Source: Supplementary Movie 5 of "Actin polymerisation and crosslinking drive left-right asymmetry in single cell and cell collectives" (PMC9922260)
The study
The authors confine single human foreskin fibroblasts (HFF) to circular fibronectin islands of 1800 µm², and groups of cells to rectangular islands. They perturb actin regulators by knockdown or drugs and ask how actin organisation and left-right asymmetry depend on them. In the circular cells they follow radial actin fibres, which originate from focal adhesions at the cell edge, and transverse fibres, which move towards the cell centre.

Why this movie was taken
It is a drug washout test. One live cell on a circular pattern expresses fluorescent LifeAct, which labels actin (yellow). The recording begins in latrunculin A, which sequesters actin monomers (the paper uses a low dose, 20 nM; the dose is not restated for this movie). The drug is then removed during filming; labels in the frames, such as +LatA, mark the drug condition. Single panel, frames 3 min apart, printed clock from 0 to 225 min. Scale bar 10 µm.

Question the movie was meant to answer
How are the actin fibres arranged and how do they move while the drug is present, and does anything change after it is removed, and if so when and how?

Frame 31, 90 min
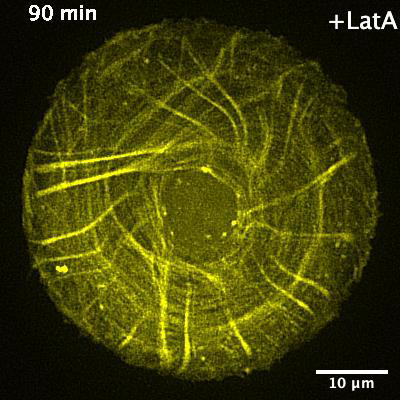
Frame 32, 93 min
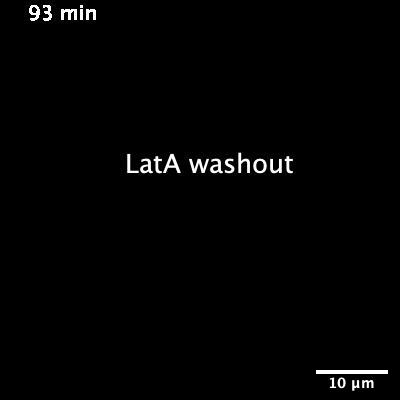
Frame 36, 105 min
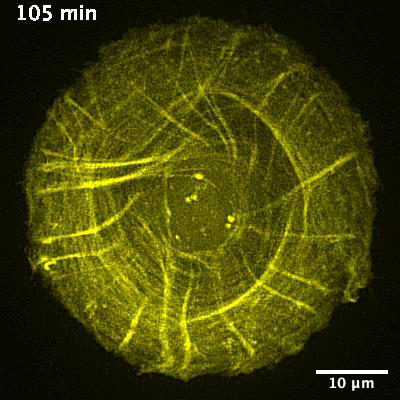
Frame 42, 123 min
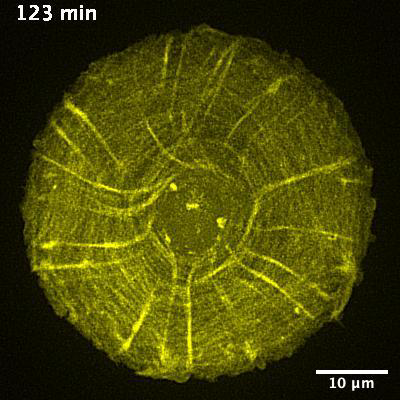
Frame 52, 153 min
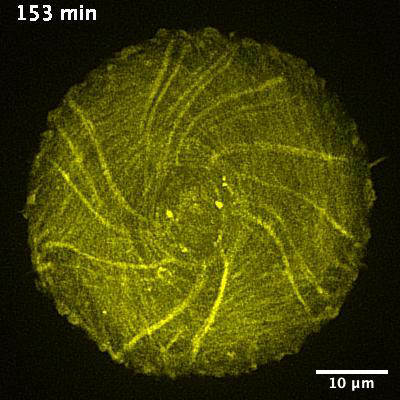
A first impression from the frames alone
Fibres become S-shaped during reversal: outer or middle segments take the new handedness while inner tips keep the old one. Seen: at about 114-126 min the left fibres' outer segments lean anticlockwise while their innermost tips still hook clockwise. At 126-141 min the lower-right fibres bow anticlockwise at mid-radius while their inner ends stay near the disc. The hooks are largely gone by about 141-147 min. Inference: the new handedness may enter from the adhesion side, with recently assembled fibre carrying it and older inner fibre acting as a record of the drug state. Alternatively, the fine peripheral transverse fibres reverse first and drag the outer segments, while the old coarse arc or the disc pins the tips. Either way, the reversal would spread along the radius and would not be a rigid turn.

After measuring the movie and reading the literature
Fibre slant reverses inward; rotation shows no delay
In the two circular cells filmed while a drug reversed or restored their actin swirl, the fibres changed slant first near the edge and about 8-14 minutes later near the centre, briefly becoming S-shaped in places, while the turning motion itself showed no clear matching inward delay.

First, the limits. No photoactivation or myosin imaging exists here, so the cause of the reversal, and whether radial fibres slide inward with the transverse arcs, are untested. There is one cell for each direction of switching, and ten minutes around washout are hidden by title cards.

Radial actin fibres in these round fibroblasts grow from adhesions at the rim and share a slant, so the network swirls. After latrunculin washout, do fibres become S-shaped, and does that show where the new handedness begins?

The S shape is real. At 105 min fibres are nearly radial at the rim and slant 40 degrees clockwise near the centre. At 114-129 min outer parts lean anticlockwise while inner parts remain clockwise; by 147 min all lean anticlockwise. Three to six of 13-17 traced fibres are S-shaped at 111-135 min, 0 of 14 and 0 of 16 at 90 and 105 min. Movie 4, drug addition, shows the mirror image, from 65 min near the rim to 79 min inside: 2 of 2 circular reversals. The steady control keeps one sign.

The first reader suggested that handedness enters from the adhesions, or that outer arcs drag fibres whose tips are pinned. Tips are not pinned; inner parts turn fastest. Slant takes 14 min (12-16) to reverse across 60 pixels in Movie 4 and 11 min (4-20) in the main movie. Rotation shows no such inward delay in Movie 4: at most 5.4 min whether fibres are assumed to slide with the arcs fully, partly or not at all. In the main movie the limit is 5.0-6.6 min if they slide mostly with the arcs, and weak otherwise. Strict simultaneity is not shown; the inside may even turn first. Nor is the bend merely carried by flow, since arcs would need 31-39 min for that distance. A common switch plus inward flow fits best, but that model is partly circular.

The best reading is that rotation changes without a clear front, and slant lags inside because earlier-wound fibre must be unwound. Pure shear without sliding remains a live rival. In Movie 4 rotation leads local slant at all four radii; in the main movie the lead is clear only at the inner three. Some outer unwinding precedes washout.

The source paper reports reversal, recovery and static slant profiles of one sign, without time by radius. The nearest papers opened describe slanting as what turns flow into swirl, or map rotation in epithelial cells without reversal. Tee 2015 and Li and Chen were not read.

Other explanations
(A) Handedness enters at adhesions and is carried in with new fibre. For: the tilt wave runs inward; in the main movie tilt and rotation delay intervals overlap slightly (4.2-20.2 against upper limit about 5-6.6 min). Against: wave is 2-3 times faster than arc flow; no rotation delay like it in Movie 4; a flow-speed front fits poorly (15.1 and 29.7 deg; only that front speed was tried). About 0.12.
(B) Outer arcs reverse first and drag outer segments while the old arc or disc pins tips. For: early hooks lie at or inside the coarse arc. Against: inner segments are not pinned, apparent rate 1-2 deg/min; no outside-first rotation seen. About 0.08.
(C) Shear of anchored fibres with little or no inward sliding; inner parts cross later because they were wound more. For: wave outruns arc flow; at alpha 0 Movie 4 rotation reverses at 35-38 min at all four radii. Against: no-flow model RMS 16.3 and 28.2, but it used flow-corrected rotation, so it was not a fair test. Shares the no-front result, differs in mechanism. About 0.18.
(D) Centre, threshold or tracing artefact. Against: synthetic spirals, centre shifts, mirror repeat, steady control. About 0.02.

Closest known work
Nearest opened: PMC9922260 (source): same movies, reversal and annular tilt. Left as new: tilt by radius through time during a reversal, and its comparison with rotation.
PMC6432717 (passages opened): tilting said to convert centripetal flow into swirling; LatA induces clockwise swirl in keratinocytes; no reversal course by radius in passages read.
PMC11078094 (passages opened): reviews Tee 2015 and the Li and Chen model of swirl switching; no spatial course in passages read.
PMC12387757 (passages opened): epithelial angular velocity by radius; rotation independent of chiral stress fibres; no reversal in passages read.
PMC10942803 (abstract only): LatA changes C2C12 chirality.
Tee 2015 and Li and Chen were not found in the searches and not read, so novelty is provisional.

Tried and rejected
- Raw angular velocity as material motion: under drug at 75-87 min it is about zero or slightly ACW while corrected rotation is mostly CW.
- Strict simultaneity: dropped after; only an inward delay as long as the tilt delay is disfavoured.
- Passive carriage by arc flow alone: rejected; wave too fast, flow-only RMS 16.8 and 14.0.
- Whole-fibre tracing as main measure: Movie 4 gave 3-6 opposite-type S traces at 40-60 min near the disc.
- Rotation at 0-36 min inside r 110: correlations too low.
- Onset relative to washout: hidden by title cards.

